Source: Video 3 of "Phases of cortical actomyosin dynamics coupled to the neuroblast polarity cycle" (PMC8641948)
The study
The authors use fast, full-volume spinning disk imaging of neuroblasts (asymmetrically dividing neural stem cells) in third-instar Drosophila larval brain explants, to ask whether the actomyosin cortex is dynamic during the division cycle and how this relates to the polarity protein aPKC.

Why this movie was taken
It follows myosin II and F-actin together in one neuroblast, with no drug treatment. GFP-Sqh (myosin II regulatory light chain, own promoter) is in the left column, mRuby-LifeAct (F-actin sensor, UAS driven by worniu-GAL4 in neuroblasts and their progeny) in the middle, and the merge on the right (GFP-Sqh green, LifeAct magenta). Top row: maximum intensity projection of the front hemisphere of the cell; bottom row: a single medial section. A dashed yellow circle marks the neuroblast in the opening frame. The printed clock is min:s relative to nuclear envelope breakdown, running from -31:30 to 11:20, about 10 s per frame. Optical sections are 0.5 µm apart; no scale bar is visible.

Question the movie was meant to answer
Where are myosin II and actin in the neuroblast over time, does either move, and how do their patterns compare?

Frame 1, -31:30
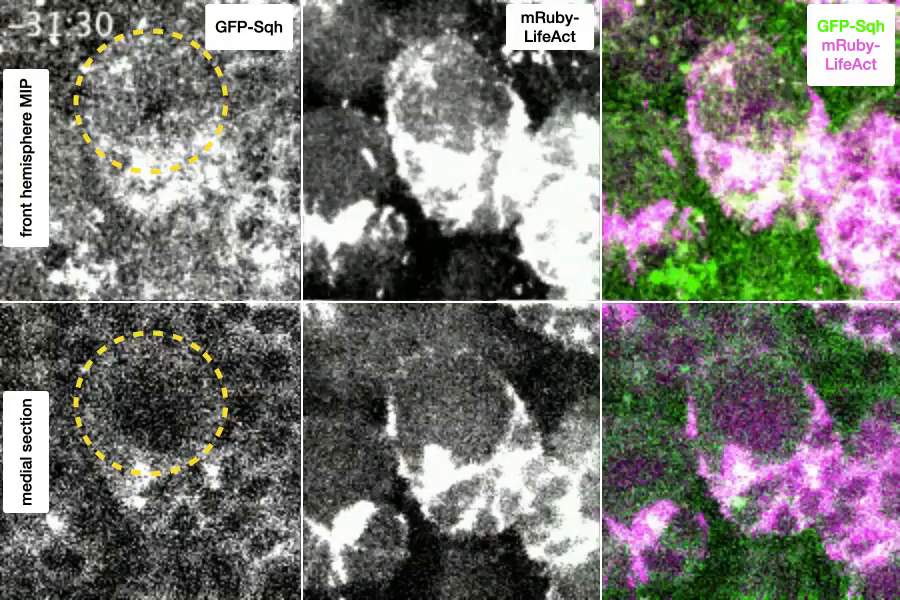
This is a neural stem cell in the larval fly brain, with the compact cluster of cells against one side probably its recent daughters. Neuroblasts are known to divide asymmetrically: aPKC gathers at the apical pole in mitosis, fate determinants are confined basally, and the small basal daughter becomes a ganglion mother cell. Beneath the membrane, F-actin forms a thin network that myosin II filaments can pull on, producing tension, cortical flow and finally the cleavage furrow. The experiment asks whether this network already moves before division, and whether motor and filaments move together.

Half an hour before nuclear envelope breakdown, the cell is in interphase, and its myosin is not concentrated at the cortex: in the medial section GFP-Sqh is faint and diffuse, lowest centrally where the nucleus probably lies. F-actin is already polarized or patchy, with LifeAct strong along the flanks and the progeny contact, weak over the opposite, presumably apical, pole, and patchy on the front surface. Some of that contact signal must belong to the daughters, which also express LifeAct. Sqh is expressed in every cell, so myosin near the contact is harder still to assign. One frame cannot show whether the actin patches move.

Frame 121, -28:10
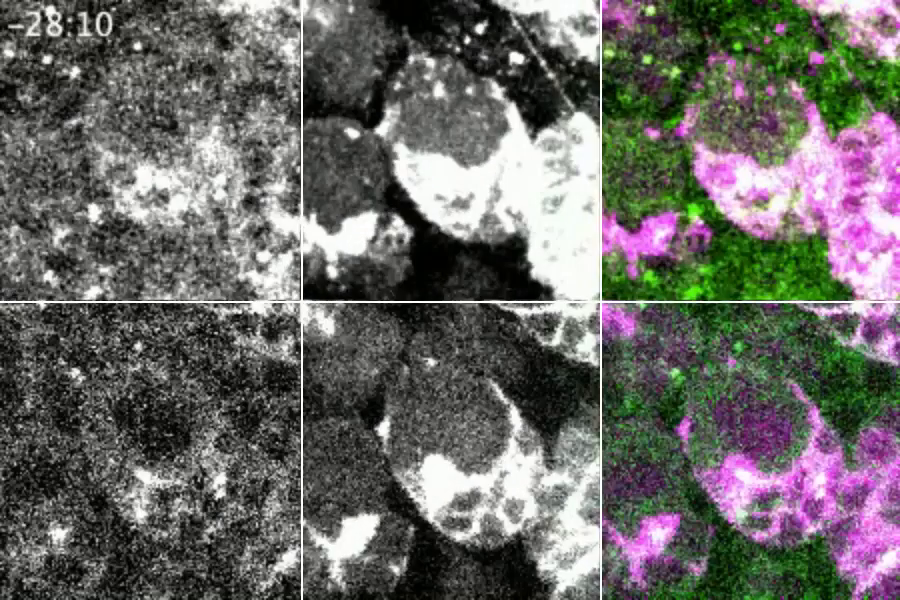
The interphase neuroblast is continually remodelling its surface actin, without a matching cortical build-up of myosin. On the front surface, the LifeAct patches seen away from the daughters at -31:30 largely fade by about -30:30, return as spots and broader patches from -29:50, and by -28:10 are scattered puncta nearer the presumed apical pole. The strong flank and daughter-contact signal persists, so the more stable actin pattern lies there and the free surface is the changeable part. Probably short-lived networks assemble and disassemble there, though patches travelling along the cortex could look similar.

GFP-Sqh remains mostly cytoplasmic around a darker, probably nuclear centre, with no continuous cortical rim. A few puncta appear near the apical margin in the medial section, but similar spots lie outside the cell, so they are weak evidence for recruitment. Actin can therefore reorganize here without obvious local myosin enrichment, although low myosin activity cannot be excluded.

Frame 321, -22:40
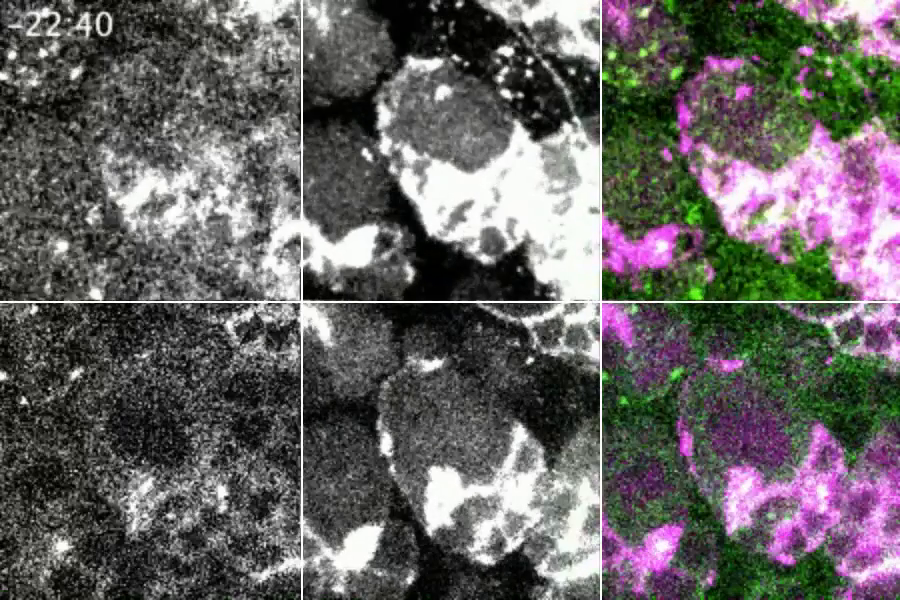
The interphase neuroblast now builds actin on its surface in episodes that travel and carry some myosin. LifeAct brightens over the middle of the front surface from -27:40, peaks there at -27:20 to -27:00, and reaches the flank farther from the large progeny mass by about -26:30 as the middle empties. Weaker brightenings of that flank follow at about -24:40 and -22:40, so surface assembly recurs roughly every two minutes. By -22:40 the medial section shows a discontinuous rim there and a bright apical patch, while actin on the opposite flank reaches less far apically than at -28:10. So the flanks are less stable than I suggested; the daughter contact is the persistent part.

The first episode moves like a small wave, probably a front of assembly followed by disassembly, although sliding patches could contribute. The bright spot nearer the apical pole stays put meanwhile, which argues against the whole cortex being swept along.

A compact GFP-Sqh patch coincides with the LifeAct patch at -27:20 to -27:00, so motor and filaments can assemble together even this early. GFP-Sqh still forms no rim in the medial section and stays mainly cytoplasmic, so recruitment is local and brief.

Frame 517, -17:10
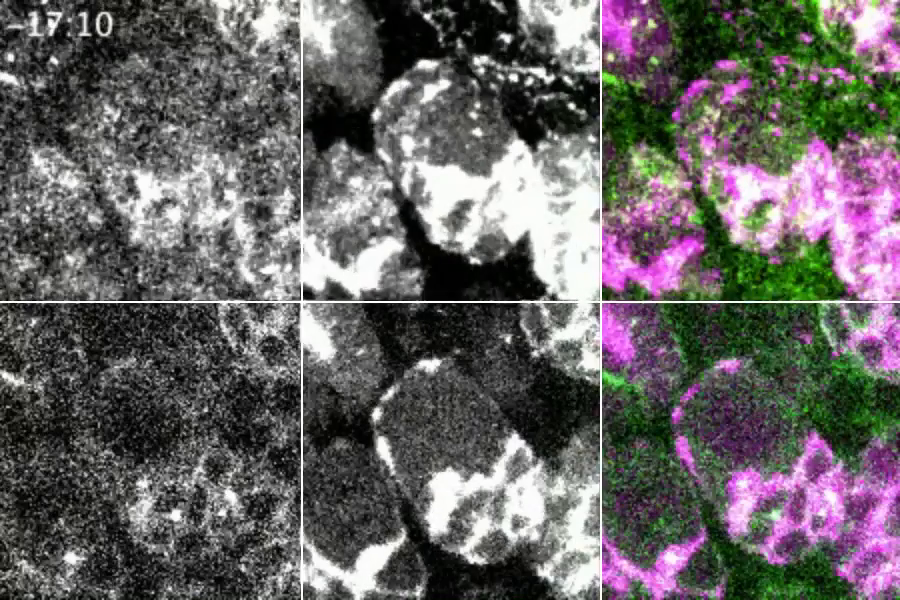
The neuroblast, still in interphase, is now sustaining a more continuous actin cortex from the flank farther from the large progeny mass to the presumed apical pole. In the medial section, separate flank and apical LifeAct patches extend into a nearly joined, beaded arc by -18:10 to -17:10, while the flank nearer the progeny mass becomes thin. Over the front surface, small spots and short streaks keep changing, and the far flank brightens at about -19:00, -18:00 and -17:10, so episodes now come about once a minute. A bright apical spot stays in roughly the same place from -22:40 to about -18:10. Some structures therefore last for minutes while the pulses pass, which favours assembly and turnover over sweeping flow.

GFP-Sqh makes no clear rim under the arc, and the darker nuclear region remains, so the lasting actin arc probably forms without strong myosin recruitment. Myosin does join some brief patches: GFP-Sqh brightens with LifeAct on the daughter-side surface near -22:00 and on the far flank near -19:00.

The neighbouring cell's front surface brightens in both LifeAct and GFP-Sqh at -17:20 to -17:10, after weaker brightenings near -20:50 and -18:20. It is probably pulsing too, rather than drifting in depth.

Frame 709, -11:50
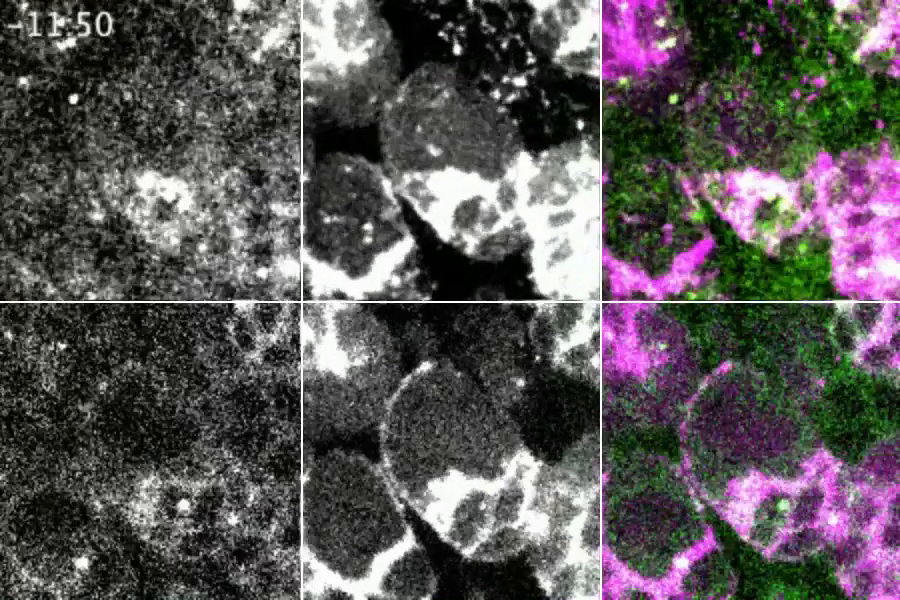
The neuroblast, still about 12 minutes from nuclear envelope breakdown, is losing its lasting surface actin while brief pulses continue. In the medial section, the thick, beaded LifeAct arc along the flank and apical side thins, mostly after about -15:00, and by -11:50 it is a finer, more even rim. Most elongated front-surface patches disappear too. A spot near the daughters stays in roughly one place from -14:40 to -11:50, while an apical patch spreads irregularly by -12:50 and is gone at -11:50.

Over these structures the far flank brightens and dims in a regular rhythm, at about -15:40, -14:30, -13:20 and -12:10, roughly every 70 seconds. The long-lived spots do not move with it, so the pulses probably reflect repeated assembly and disassembly rather than the sweep of a fixed network.

GFP-Sqh brightens with several of these pulses, most clearly as a streak on the far flank at -17:00 to -16:50, so the interphase cortex can already recruit myosin briefly. Its medial rim is at most faint, and its dark nuclear region persists, consistent with an intact nucleus.

The neighbour brightens again near -16:00, -15:00 and -13:50, in LifeAct and GFP-Sqh together, so the same kind of pulsing occurs there.

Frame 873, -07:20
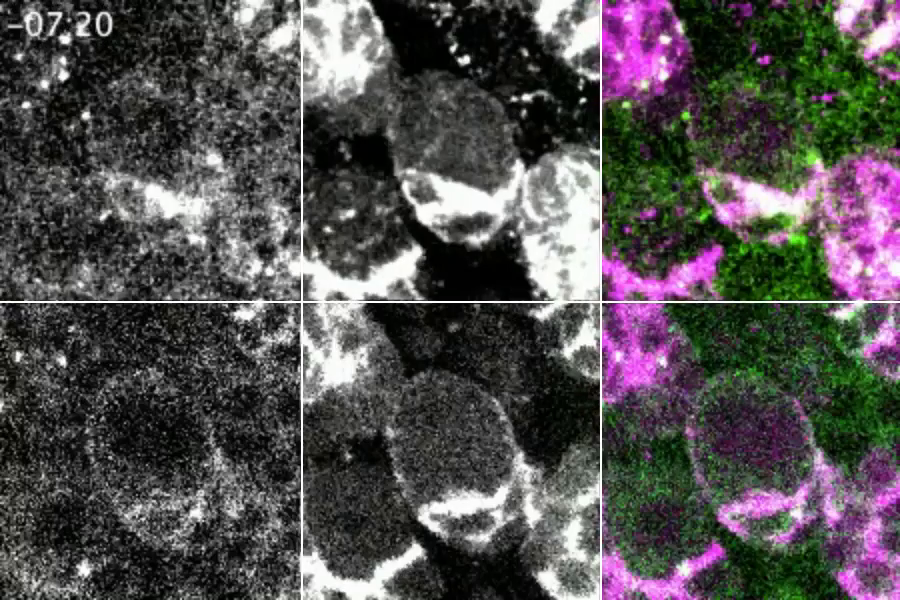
The neuroblast's cortex now pulses rhythmically, and each strong surface pulse carries actin and myosin together. LifeAct peaks on the flank farther from the large progeny mass at -11:10, -10:10, -09:00 and -07:50, about every 65 seconds, and GFP-Sqh follows within about ten seconds. Between pulses the front surface is nearly bare. The pulses are also much stronger than before -12:00.

The pulses travel. At -08:10 a speckled network lights up on the daughter side of the front surface, by -08:00 it covers most of the surface, and at -07:50 to -07:40 it is brightest toward the apical pole and far flank before fading at -07:30. Averaged over the interval, the apical far flank brightens 10 to 15 seconds after the region near the daughters. Such speed and full clearance look like a wave of assembly followed by disassembly, possibly with contraction, though sliding cortex could contribute.

In the medial section, a thin GFP-Sqh rim is faint around -09:40 and clearer at -07:20, while LifeAct evens out around the cell. Myosin is probably beginning to load onto the cortex before mitosis. The neuroblast is now a smoother oval, with the adjacent daughter flattened into a crescent, consistent with early rounding, though daughter rearrangement could contribute. The dark nuclear region persists.

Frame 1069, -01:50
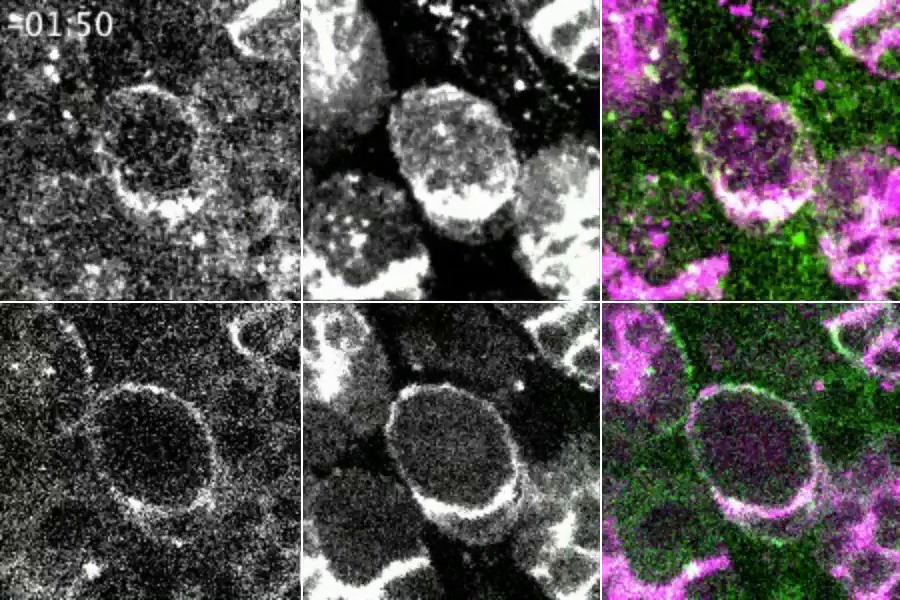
The neuroblast sends a train of actomyosin pulses across its surface, and its myosin ends the interval in a continuous cortical shell. Five pulses pass about a minute apart, the far flank peaking at about -06:40, -05:40, -04:40, -03:30 and -02:40, with a nearly quiet surface between them, as at -06:20, -05:20, -04:10 and -03:10. Most start on the flank nearer the large progeny mass and cross to the opposite flank. One lights the near flank at -06:10 to -06:00, fills the surface at -05:50, and is confined to the far apical flank at -05:40 to -05:30. GFP-Sqh follows the same path, level with actin or up to about ten seconds behind.

The path runs mainly across the apical-basal axis. A front that crosses the cell in under a minute and leaves bare cortex is probably a wave of assembly and disassembly. In frogs and starfish, Rho and actin form comparable excitable waves [PMC4905281], but Rho is not reported here. Slower movement appears as well: a compact LifeAct spot drifts apically from -03:20 to -02:00 while pulses pass over it, suggesting the cortex itself begins to slide.

In the medial section, GFP-Sqh brightens on whichever side the pulse occupies, then forms a nearly complete rim by about -02:00, alongside a more even LifeAct rim thickest at the daughter contact. Myosin has probably moved from cytoplasm to cortex, raising tension before nuclear envelope breakdown.

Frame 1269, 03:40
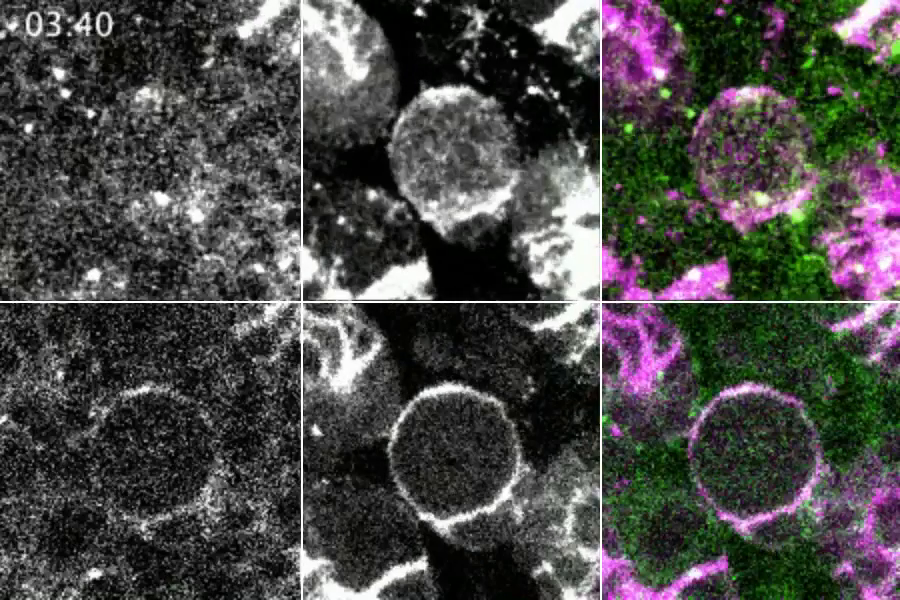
The neuroblast enters mitosis, stops pulsing across its surface and gathers its actomyosin toward the presumed apical pole. A last broad pulse fills the front surface at -01:40 to -01:20. From about -01:00 LifeAct and GFP-Sqh build into an apical cap, peaking near 00:00, while the mid-surface dims; both also remain at the daughter contact. A LifeAct spot over the middle surface appears to keep moving apically, roughly halving its distance to the apical edge between -02:00 and 00:30 even though that edge moves the other way. Apical flow therefore probably contributes, alongside local recruitment. Other work describes actin-dependent apical movement of membrane features in prophase [PMC8174105].

The myosin rim becomes uneven rather than disappearing. Apical GFP-Sqh is about twice as bright as the flanks around 00:00, then declines slowly, and at 03:40 a thin rim still surrounds most of the cell, brightest apically. Meanwhile GFP-Sqh fills its dark nuclear region between about -00:30 and 00:30, consistent with nuclear and cytoplasmic contents mixing.

LifeAct forms a persistent ring, strongest apically, while the contact band thins and the front surface loses its coarse patches. As the cap forms the cell shortens along its apical-basal axis, then lengthens again and is nearly circular by 03:10. Cortical tension probably drives the shortening, with actin and residual myosin then holding a stiff, round cortex against osmotic pressure.

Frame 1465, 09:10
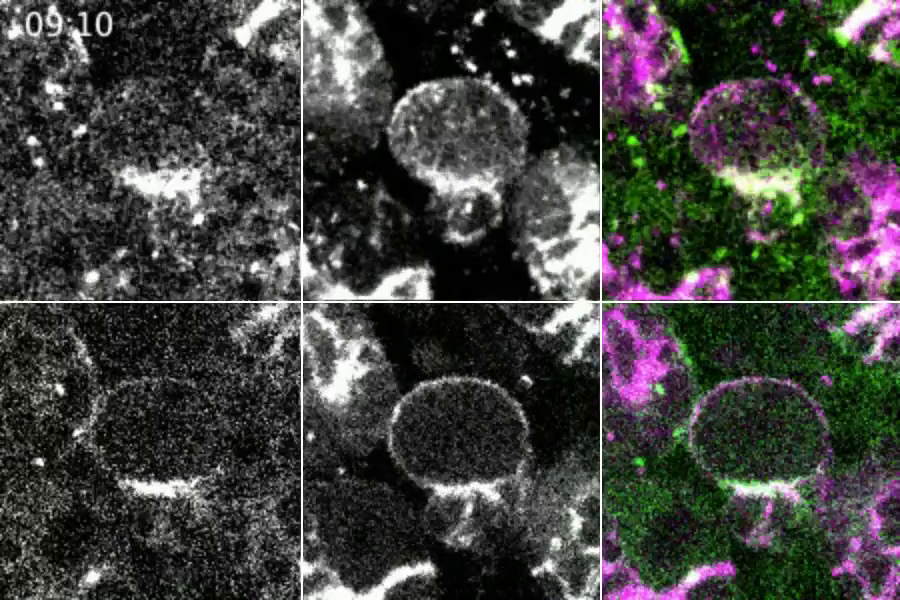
The neuroblast divides asymmetrically: it clears myosin from the apical cortex, concentrates it basally, and pinches off a small daughter. At 04:40 GFP-Sqh is a thin, nearly even rim. By 05:30 the cell lengthens apically-basally as apical GFP-Sqh weakens; by 06:20 myosin fills the basal half, apical LifeAct has thinned, and the cell is pear-shaped. By 06:50 myosin has left the basal tip too and is confined to the furrow. Relaxed apical cortex probably expands under pressure while the furrow region contracts.

The cortex itself slides during this step. From about 06:20 to 07:50, individual LifeAct spots on the neuroblast's surface spread away from the apical pole down both flanks, moving basally by about 3% of the cell's diameter every ten seconds. Basal-directed flow is therefore seen for actin; apical expansion probably helps to stretch it. For myosin, photoconversion in other neuroblasts shows one flow leaving the apical cortex at anaphase onset and a later one leaving the basal cortex [PMC5680339], which the order here matches.

By 07:20 the furrow is deep, with both markers concentrated there, and the basal bud confirms the presumed polarity. By 08:10 to 09:10 myosin flattens into a band along the daughter interface, while the neuroblast regains a faint rim. Ingression looks nearly complete; abscission is not shown. LifeAct remains around the whole neuroblast, so its cortex persists where myosin had cleared.

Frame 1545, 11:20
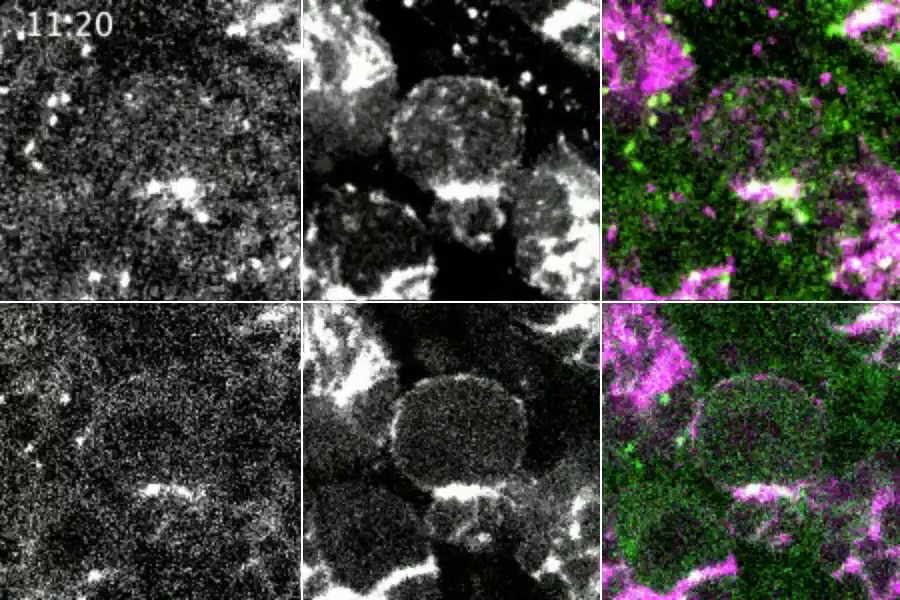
The neuroblast is leaving division: it disperses its contractile myosin, rebuilds its nucleus, and actin consolidates between it and the newborn daughter. The GFP-Sqh band at the interface narrows and weakens from about 10:10, leaving a short band of bright spots by 11:20, and the faint myosin rim around the neuroblast mostly fades. LifeAct there instead tightens into a thick, flat bar by 10:40 and stays. Motor and filaments, concentrated together in the furrow, are therefore separating again, probably as myosin filaments disassemble while actin supports the new contact, to which both cells may contribute. Abscission still cannot be judged.

Inside the neuroblast a region dark for GFP-Sqh reappears at the centre by about 10:00 to 10:30 and is distinct by 11:20. The nuclear envelope has probably re-formed and excludes myosin again, as before mitosis.

Elsewhere the neuroblast's LifeAct rim thins unevenly and its front surface dims, apart from brief spots and a streak around 10:10 to 10:40. This resembles a return toward the patchy interphase cortex, though no new travelling pulse is visible.

A neighbouring cell shows a GFP-Sqh rim until about 10:00 that is largely gone by 10:40, so cortical myosin is transient there too.

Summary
The neuroblast's actomyosin cortex is dynamic throughout, and its movement changes character at mitosis. In interphase, LifeAct patches form and vanish on the free surface, some travelling and some with brief myosin patches (-27:20, -17:00), while strong actin persists at the progeny contact and GFP-Sqh stays mainly cytoplasmic. Surface episodes come about every two minutes at first and about once a minute from -19:00. From about -12:00 they become strong actomyosin pulses, 64 seconds apart on average, that mostly cross from the flank near the large progeny mass to the opposite, apical flank. A continuous myosin rim forms by about -02:00.

From about -01:00 surface pulses give way to an apical cap of both proteins, peaking near nuclear envelope breakdown. By 03:40 the cell is round, with a strong actin ring and a thin, apically biased myosin rim. From 05:30 myosin clears apically, then from the basal tip, and actin slides basally toward the furrow, deep at 07:20. Local contraction and apical relaxation probably shape the small basal daughter. By 11:20 myosin dwindles at the interface, an actin bar remains, and GFP-Sqh is again excluded from the nucleus.

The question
The movie answers this well for location and timing. Actin is cortical throughout but patchy in interphase; myosin is mostly cytoplasmic until a rim builds from about -09:40 to -02:00. Their patterns match in the pulses, with myosin level or up to about ten seconds behind, in the apical cap and in the furrow. They differ in the long-lived interphase actin patches, which carry little myosin, and in the actin that stays apically after 05:30 and at the interface after 10:40.

Both patterns move: across the cell before mitosis, apically around nuclear envelope breakdown, then basally. Whether filaments slide differs by phase. The fast pulses are probably assembly waves, since long-lived spots stay put beneath them. Apical sliding is likely but rests on few features. Basal sliding of actin in division is clear from individual spots; myosin sliding is not resolved here. Noisy GFP-Sqh, progeny signal and a single cell limit the comparison.

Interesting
First, the pulses are regular, travel repeatedly in one direction and strengthen before mitosis. An excitable Rho-actin circuit, as in frogs and starfish [PMC4905281], could produce them, with myosin recruited downstream. I am confident in the rhythm, not the cause. A Rho activity sensor, with acute inhibition of Rho kinase or Cdk1, would test this.

Second, pulses across the surface stop within about a minute of the apical cap forming. Polarity cues or mitotic kinases might convert a wave-forming cortex into a flowing one. Confidence is moderate in the timing and low in the mechanism. Imaging myosin with aPKC, and repeating it without aPKC, would show whether polarity is needed for the switch.

Third, an actin bar outlasts most myosin between neuroblast and newborn daughter, resembling the earlier persistent progeny contact. It might stabilize adhesion and keep daughters basal. I am confident in the bar, but not its function. Labelling each cell separately, then depleting Arp2/3 or E-cadherin, could show which cell builds it and whether daughters detach.

